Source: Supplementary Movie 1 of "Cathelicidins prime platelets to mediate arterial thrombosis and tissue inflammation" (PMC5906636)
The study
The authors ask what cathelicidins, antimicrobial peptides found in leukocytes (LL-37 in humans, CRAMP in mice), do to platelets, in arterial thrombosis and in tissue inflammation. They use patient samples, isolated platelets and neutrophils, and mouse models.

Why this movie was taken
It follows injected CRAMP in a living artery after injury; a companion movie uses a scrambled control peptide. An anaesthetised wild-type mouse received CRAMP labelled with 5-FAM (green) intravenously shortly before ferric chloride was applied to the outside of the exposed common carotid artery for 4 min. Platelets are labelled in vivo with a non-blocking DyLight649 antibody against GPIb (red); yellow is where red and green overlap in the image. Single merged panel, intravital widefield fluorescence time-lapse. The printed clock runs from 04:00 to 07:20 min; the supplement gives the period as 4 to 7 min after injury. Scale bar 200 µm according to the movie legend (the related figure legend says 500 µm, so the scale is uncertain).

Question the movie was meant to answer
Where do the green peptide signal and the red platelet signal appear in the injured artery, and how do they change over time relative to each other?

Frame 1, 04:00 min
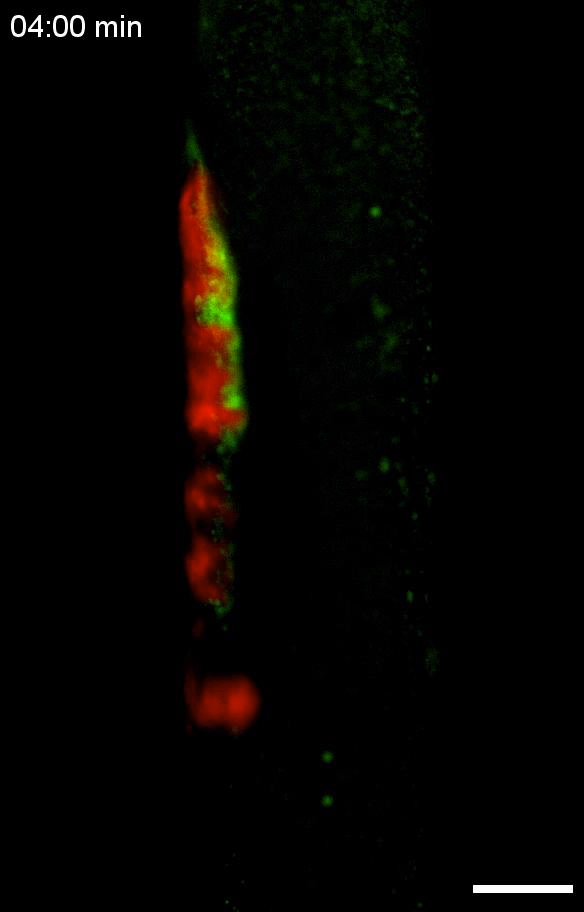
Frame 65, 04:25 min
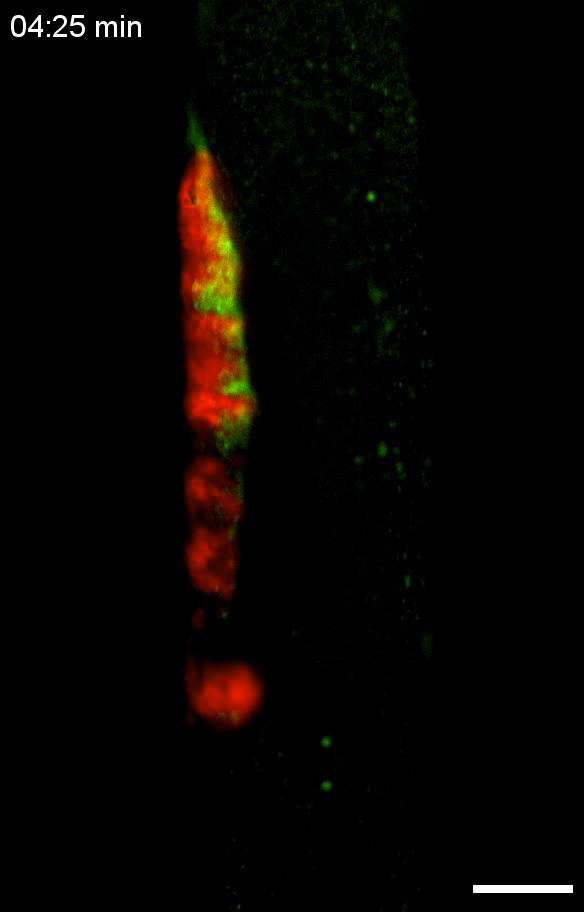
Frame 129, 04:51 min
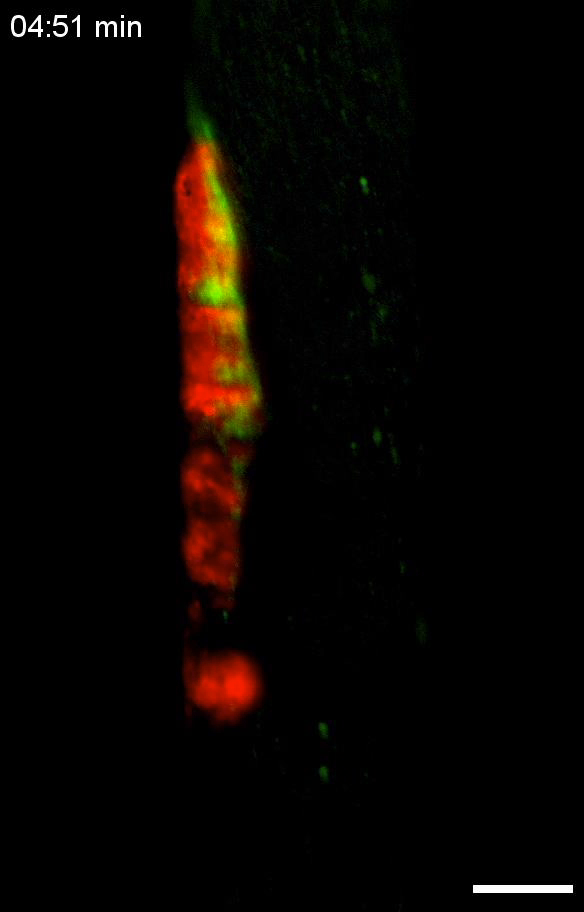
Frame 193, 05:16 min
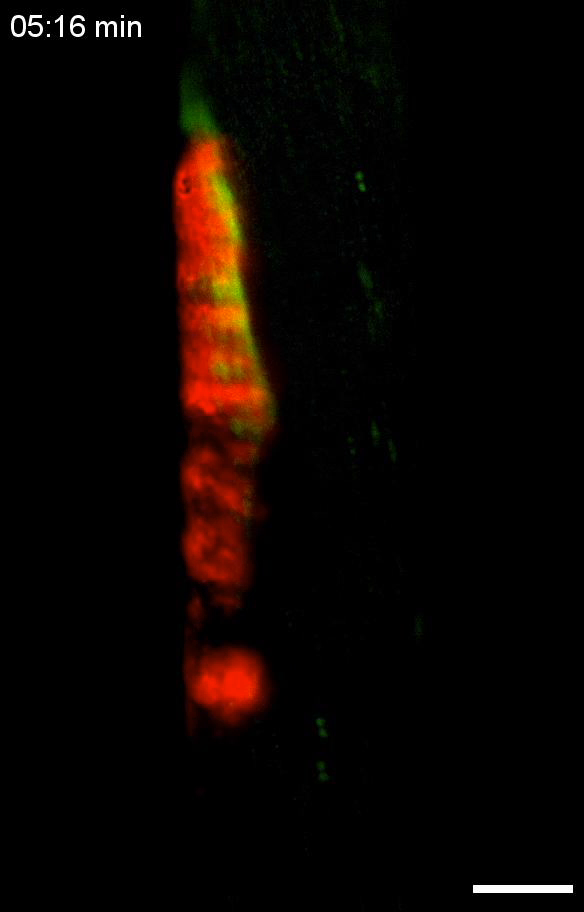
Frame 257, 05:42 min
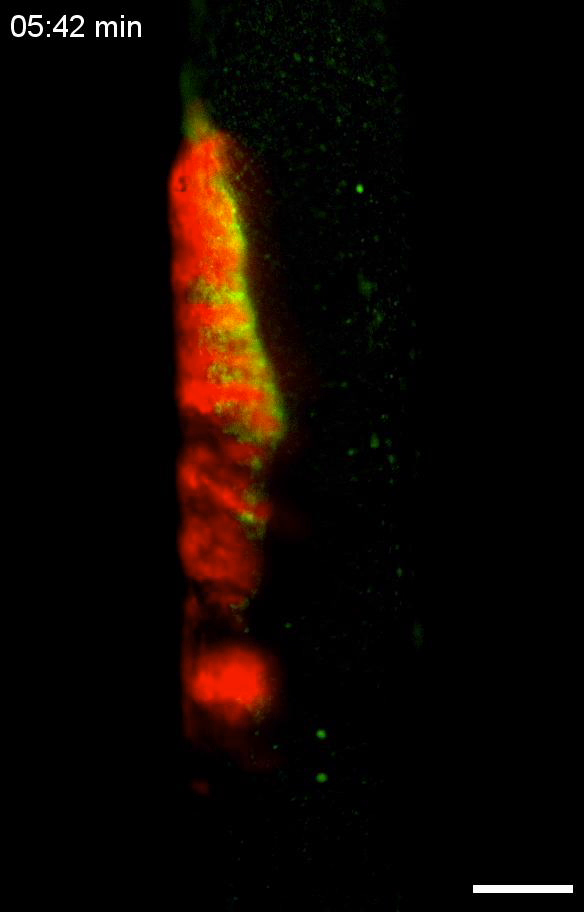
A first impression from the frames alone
CRAMP speckle and the late platelet carpet occupy complementary vessel territories; the early speckle may predict the injury border. Seen: from 04:00 the vessel above the main deposit shows a fine CRAMP-channel speckle across much of its width, which becomes sparse beside the thrombi. Two to three minutes later the diffuse GPIb layer fills the speckle-poor segment and stops at an oblique border near where the dense speckle ends. The speckled area stays largely platelet-free. Inference: a cationic peptide could coat intact endothelium or its anionic glycocalyx, which ferric chloride strips or masks, so loss of speckle would mark damaged lining before platelets cover it. Alternatives are tissue autofluorescence, fluorescein quenching by iron, uneven illumination or a focal-plane difference.

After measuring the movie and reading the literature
Green speckle fades gradually across later platelet border
In one mouse artery, fixed green specks were densest in the stretch that platelets later left uncovered, but they faded gradually along the vessel and did not trace the platelet border, so there is no evidence that they predict where the injury ends.

What cannot be tested comes first. There is one CRAMP movie, from one mouse, with no image before injury, none without peptide and no endothelial stain. The scrambled control is a single movie clipped to black. The cause of the speckle is therefore open.

What is seen is this. Fine green specks lie on the upper vessel from the first frame and thin out beside the thrombi. They move with the tissue, and the pattern re-matches through the clip at 0.54-0.82 (no shuffled null was run), so they are probably fixed structures rather than flowing cells. Later a GPIb layer fills the middle segment. At a fixed threshold its upper edge seems to advance, but the steepest-gradient line shifts only about 5-15 pixels from frame 381, as expected of an anchored patch edge.

At coarse scale the first reader is right: speckle is denser where platelets do not settle at the upper end. My first analysis gave an AUC of 0.59, but black tiles at the vessel margins pulled it down; without them 14 uncovered against 49 covered tiles give about 0.89, computed by hand from a check's table. Height along the vessel alone does as well (0.93).

The finer claim, that speckle predicts the border, fails the tests available. At a fixed height, uncovered tiles are brighter in only 15 of 28 pairs. The speckle ramps down over more than 100 pixels without a step at the border. Its half-level runs differently from the border: platelets overrun dense speckle on the left and stop short of the half-level's far side on the right. Speckle did not predict arrival time (rho 0.07), although column did (0.68); with so many near-black tiles this null is weak. A lower platelet-free strip has almost no speckle, though it may simply be injured wall not yet covered. In favour of a match, oblique iso-lines fit slightly better than flat ones.

The printed Fig. 1e shows the speckle with CRAMP and not with the scrambled peptide, and the passages read do not comment on it. Real peptide binding to wall is possible. So are iron absorption, tissue depth and uneven light; early green on the deposits also declines down the vessel, yet bright low spots and late green low deposits argue against light alone.

PMC4116643 already describes an easily identified injury border in this model. What is left is an uncommented, unidentified speckle with a coarse lengthwise fall in one movie.

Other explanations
A. Peptide on intact endothelium or glycocalyx, lost where ferric chloride acts, about 15%. For: speckle in the CRAMP but not the scrambled movie, dense on the uncovered side, anchored edge. A graded injury could give a ramp. Against: no step, no same-row separation, layer overruns dense speckle, dark lower strip. Endothelial state never imaged.
B. Iron discoloration, absorption or quenching in the exposed segment, about 13%. For: early green falls on wall and deposits alike. Against: bright peptide at rows 250-350, bright fixed spots at rows 757 and 800, and lower deposits reach 101-128 late.
C. Uneven illumination or focus tilt alone, about 9%. Against: low fixed spots are bright and roughly as compact as the upper one (42-67 vs 30-60 px at half maximum), but wall depth could differ.
D. Autofluorescent or adventitial tissue or cells alone, about 8%. For: correlated red component of the specks (G-R r 0.68), though compression and colour tables can produce it. Against: absent in the scrambled movie, subject to clipping.

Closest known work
Nearest opened: PMC4116643 (passages), same ferric chloride carotid model: endothelial denudation, and the border of the injured area described as easy to identify. Same: a localised injury patch with a visible edge. Different: no peptide, no speckle, no prediction. PMC5906636 (source, opened): peptide on platelets; wall speckle not discussed. PMC5900850 (opened, a check, header only): title links LL-37 and heparan sulfate proteoglycan; content not readable. Not opened: PMC10114025, PMC12806164. Left as new: only the uncommented fixed speckle and its coarse lengthwise fall, in one movie.

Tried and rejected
Circulating cells: disfavoured, the pattern persists with the tissue. Advancing platelet front at clip end: suggested by fixed thresholds, not by the steepest gradient. Repeated frames: no near-identical neighbours. Red colour-table component in green (about 0.12-0.15 of red) subtracted in checks. Single-reference registration jumped at frame 326; three landmarks used instead. The AUC of 0.59 as evidence against the pattern: withdrawn, because margin tiles lowered it. The label 'artefact' in my first draft: withdrawn, since specks and coarse pattern are real and only the border match fails.

